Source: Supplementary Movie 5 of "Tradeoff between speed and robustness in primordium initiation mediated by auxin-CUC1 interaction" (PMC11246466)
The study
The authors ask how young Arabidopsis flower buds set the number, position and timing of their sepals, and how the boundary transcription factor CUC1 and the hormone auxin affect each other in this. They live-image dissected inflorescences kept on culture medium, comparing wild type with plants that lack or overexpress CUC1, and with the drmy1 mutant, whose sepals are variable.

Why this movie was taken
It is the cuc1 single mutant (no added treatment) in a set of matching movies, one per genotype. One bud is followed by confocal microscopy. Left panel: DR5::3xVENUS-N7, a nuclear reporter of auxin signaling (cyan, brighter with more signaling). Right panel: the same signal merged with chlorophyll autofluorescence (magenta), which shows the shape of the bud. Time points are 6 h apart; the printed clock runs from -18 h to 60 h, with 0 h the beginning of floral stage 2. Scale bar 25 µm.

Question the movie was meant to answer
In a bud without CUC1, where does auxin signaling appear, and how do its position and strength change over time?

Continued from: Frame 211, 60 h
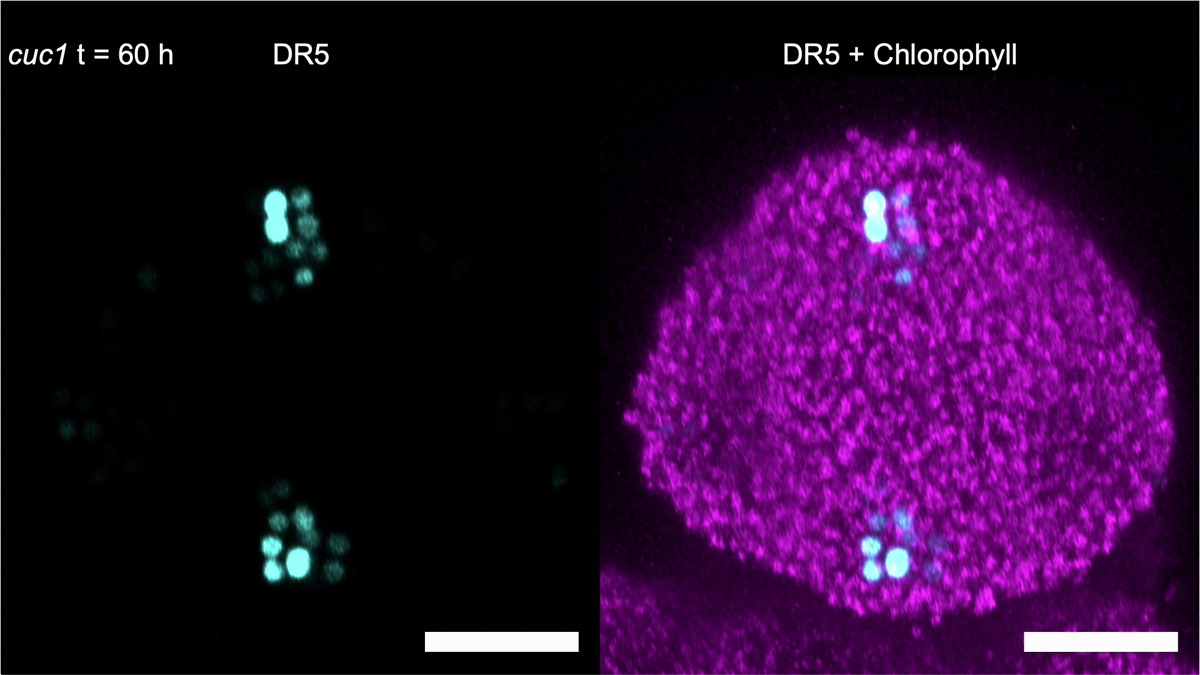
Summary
In flower buds, auxin transport and local synthesis are thought to set where auxin accumulates. Cells respond by degrading Aux/IAA repressors, and DR5 reports that response with a lag. In this *cuc1* bud, response began before stage 2 as an unequal patch on one flank (-18 h), then joined by the opposite flank (-12 h) and a few weak cells at the outer edge, perhaps the cryptic bract. By 0 h it had narrowed to a few cells on each side. A crease separated the bud from the tissue below by 12 h, so this boundary formed without CUC1, perhaps supported by CUC2. An outer focus appeared by 18 h and an inner one by 24 h, completing a four-site cross while the lateral sites faded. The inner focus was the stronger by 30 h, and the two were about equal by 60 h, although saturation limits that comparison. From 42 to 60 h, cells in both foci divided, the strongest response lay mostly in cells nearest the bud's edge, and the foci moved apart as the bud grew, from about 34 µm at 24 h to 52 µm at 60 h. The outline became more angular, perhaps early sepal outgrowth, but no separate sepal was visible.

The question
Without CUC1, auxin signaling appears first on the two lateral flanks (-18 to 0 h), then at the outer (18 h) and inner (24 h) positions. The lateral sites weaken to traces but remain detectable. The outer and inner foci strengthen, stay on one axis and are still bright at 60 h, each dominated by a few cells. The matching wild-type bud follows the same order and positions: lateral sites first, outer at 18 h, inner at 30 h. CUC1 is therefore not needed for this layout here. The clearest difference is at the lateral sites, where the wild-type bud has more responding cells and at 60 h still carries about a quarter as much signal as its outer and inner foci, against about one-twentieth in *cuc1*. With one bud each, that may be bud-to-bud variation. For this bud, the movie answers position and order clearly; the 0, 24, 36 and 60 h frames show them best. Strength is answered only partly, because saturation, display settings, Venus stability, dilution by division and tilt affect brightness. More buds are needed to say whether CUC1 loss changes strength or timing.

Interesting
First, the lateral sites respond earliest yet fade before visible sepals form. The wild-type bud's lateral sites also decline after 0 h, to roughly a third, so fading is not peculiar to *cuc1*, though it goes further here. A brief auxin pulse might be enough to specify lateral sepals. The fading is clear, although the curved flanks may lose some signal; its meaning is a guess. Imaging DR5 with a sepal-identity or outgrowth marker, from several angles, would test it.

Second, successive divisions at the sites tend to turn by about a right angle. Daughters stacked along the outer–inner axis (one flank at 0 h, the outer focus at 30 and 48 h) later include cells that split side by side (24, 54 and 60 h), and side-by-side pairs (outer focus at 42 h, inner at 48 h) later give stacked ones at 60 h. Such alternation could follow from cell shape alone, without any instruction from auxin. I am fairly confident of the divisions, less so of any rule, because only bright cells can be followed. Nearby cells also differ greatly in brightness; cell-intrinsic noise in DR5 expression is known in wild-type buds (PMC12092670), as an alternative to selective auxin supply. Membrane-marked lineage tracing with a ratiometric auxin sensor such as R2D2 would help.

Third, a file of flattened nuclei beneath the early bud (-18 h) extends downward, then fades, and the crease later forms across its upper end. It may be early vasculature draining auxin, or its upper cells may have been deforming at the incipient boundary. Confidence is low; depth-resolved imaging of PIN1 with a membrane marker and a procambium marker such as ATHB8 would test it.

